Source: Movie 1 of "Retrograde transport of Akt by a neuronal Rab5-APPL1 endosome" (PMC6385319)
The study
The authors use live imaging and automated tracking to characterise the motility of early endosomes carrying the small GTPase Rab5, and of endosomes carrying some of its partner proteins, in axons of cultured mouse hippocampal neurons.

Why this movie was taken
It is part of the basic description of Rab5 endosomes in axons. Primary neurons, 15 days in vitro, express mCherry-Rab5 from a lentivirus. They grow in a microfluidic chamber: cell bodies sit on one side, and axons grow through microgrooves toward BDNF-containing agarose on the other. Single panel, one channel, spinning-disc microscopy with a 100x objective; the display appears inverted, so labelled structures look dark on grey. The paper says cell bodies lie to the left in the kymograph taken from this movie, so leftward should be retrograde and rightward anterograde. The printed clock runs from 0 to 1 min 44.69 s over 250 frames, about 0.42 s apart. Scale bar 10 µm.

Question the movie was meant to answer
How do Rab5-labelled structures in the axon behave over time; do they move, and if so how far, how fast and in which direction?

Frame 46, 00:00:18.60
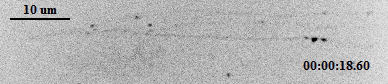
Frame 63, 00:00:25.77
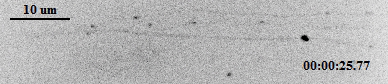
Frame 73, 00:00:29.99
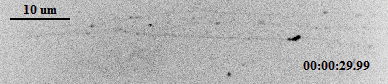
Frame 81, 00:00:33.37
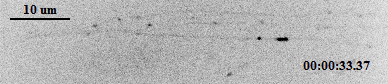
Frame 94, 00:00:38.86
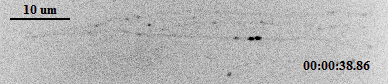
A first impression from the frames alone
A still endosome may become a fast retrograde carrier after contact with the bright cargo. Frames: a weak punctum stays put for about 19 s. The bright cargo reaches it, and at 20 s the punctum lies at the cargo's leading edge. It is no longer separate by about 24.5 s. A thin leading tip then appears at about 30 s and detaches by 32-33 s as a small carrier running at about 1.4 µm/s, while the old site is empty. The carrier emerges from the same side of the cargo where the punctum was met. It also looks more strongly labelled than the punctum had been. Inference: contact may have supplied motors, adaptors or Rab5 membrane, or removed an anchor. Alternatives are a tubule pinched from the bright cargo, or another endosome hidden in it, with the punctum absorbed.

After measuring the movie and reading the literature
Resting endosome vanishes when bright cargo stops beside it
In one nerve fibre a faint resting Rab5 endosome disappeared when a bright group of endosomes stopped beside it, and about ten seconds later a small fast carrier left the front of that group, but the movie cannot show that the two are the same endosome.

First, what could not be tested. Whether the resting endosome became the fast carrier needs a label on that endosome, and the mechanism needs a motor marker. Neither exists here, and the cargo is saturated. What follows is one event.

Axonal endosomes often rest, and what starts them moving is an open question. A weak punctum stays within 0.13 µm (SD) for frames 1-44, about four times above bare axon. The bright cargo arrives at frames 47-50. The punctum shifts about 0.7 µm ahead of it, returns, and is no longer separate from about frame 57. Afterwards the site is as dim as bare axon over 95 measured frames. A small leader separates at frame 74, runs at 1.6 µm/s, pauses twice and is recaptured at about frames 100-101. So the reported sequence is real, with slightly earlier timing.

The identity claim is weak. The cargo is a train that splits and rejoins at frames 13-25 and 43-47, before contact. Two small objects leave it afterwards, not one. The leader is 1.6 times brighter than the punctum at first, about 1.4 after scaling to a control spot, and the faint object is 13-29% dimmer. In favour of identity, the leader falls to punctum level by frames 93-99, closer than the faint object. The lobes slide past one another, and the lobe on the punctum's side ends up trailing, so 'same side' does not help.

Counts across movies do not support a rule. Of seven hand-picked encounters, the still punctum was gone in the later window in three (main x = 306; Supp movie 1 y = 82 and 192) and kept in four. A fast leader that ran on followed in one of seven. In Supp movie 1 a small object also leaves ahead of a stalled APPL1 cargo, but it stops after about 2.5 µm, and signal at the old position persists about ten frames after it left, so I do not count it as a repeat.

A later weak object stops 0.5-0.6 µm from the vacated site. Resting may partly belong to the place; this is one example and an inference.

The paper plots the event in Fig. 1B and I found no discussion of it; Supp. Fig. 1 was not seen as an image. The nearest opened result is fusion and fission between resting and moving axonal mitochondria; Rab5 vesicles kiss and run on sorting endosomes outside axons. What remains new is a single example in Rab5 endosomes. Motor or label donation is untested.

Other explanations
1. Punctum becomes the leader (30%). For: the site empties; before contact two lobes plus a punctum, after contact two lobes plus a leader; late leader brightness (1378) is close to the punctum's (1254), closer than the fourth object's (about 0.9-1.1 thousand). Against: 1.6 times brighter for its first 19 frames; identity is lost for about 16 frames (57-73) in a saturated blob; a fourth small object also leaves; lobes slide past each other and the lobe on the punctum's side (y about 37) ends up trailing, so 'same side' is not evidence. 
2. Member or tubule of the train (in the 60%). For: repeated splitting before contact. Against: the measured pre-contact lobes were both bright; no small leader ran ahead before contact. 
3. Punctum is the faint fourth object (about 15%, inside the 60%). For: nearer in brightness than the early leader. Against: 13-29% dimmer than the punctum, few frames, swallowed by frame 88. 
4. Punctum bleached, left focus or was merely passed (under 10%). Against: 13% loss over 44 frames, then absent for 95 frames. 
5. Stillness belongs to the place (not exclusive, about 40%). For: a later weak retrograde object stops at x = 302.3-303.3, 0.5-0.6 µm from the vacated site (910-927 a.u.); the cargo paused there too. Against: one example, no bouton marker, chance not tested.

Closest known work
Nearest opened: PMC4705540 (passages): in Drosophila axons stationary mitochondria regularly fuse and divide with moving ones, 27 of 35 events. Same: resting and moving organelles of one kind merge and part in an axon. Differs: mitochondria; no fast new carrier in the passages read. 
PMC6385319 (source; opened): plots the event in Fig. 1B without comment found. 
PMC9359993 (passages): FERARI-mediated kiss-and-run of Rab5 vesicles with SNX1 sorting endosomes. Same: Rab5 compartments meet, exchange and part. Differs: not axons, no start of long runs. 
PMC5427517 (passages): stationary retrograde carriers in hippocampal axons become fewer and fast ones more after stimulation. Differs: population effect, no contact. 
PMC9882315, PMC5176036 (abstracts only): peroxisomes move on early endosomes in fungi. PMC6884526 (abstract only): TrkB amphisomes signal at boutons during retrograde transport. 
Left as new: one example of a resting Rab5 endosome lost to a passing endosome train in a mammalian axon. Its mobilisation is not shown.

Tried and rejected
Spliced or repeated frames: no duplicates. First kymograph rows missed the axon; redone. Signal budget across the merger: impossible, saturated. Label left at the x = 248 pause: no clear deposit (505 before, 526 then 433 after). 
Encounter count (hand-picked, not exhaustive). Lost: main x = 306; Supp movie 1 y = 82 (253 to 89, background 88) and y = 192. Kept: main x = 248; Supp movie 1 y = 187 (saturated); Movie 3 x = 288 (1464 to 1448, shifted about 5 px, then back) and x = 192, which is about 5 px off the passing track and falls slowly (2518, 1742, 1292) without vanishing. Not scored: weak or changing spots (main x = 90, 137; Supp movie 1 y = 91, 100, 110, 166). 
Supp movie 1 as a repeat: demoted. The small object moves off at frames 205-212, yet the y = 191-192 position still reads 185-156 at frames 220-223 and is down to 94 only by 236-248. Either the punctum outlasted the departure or the denoising leaves a lag; I cannot tell which.

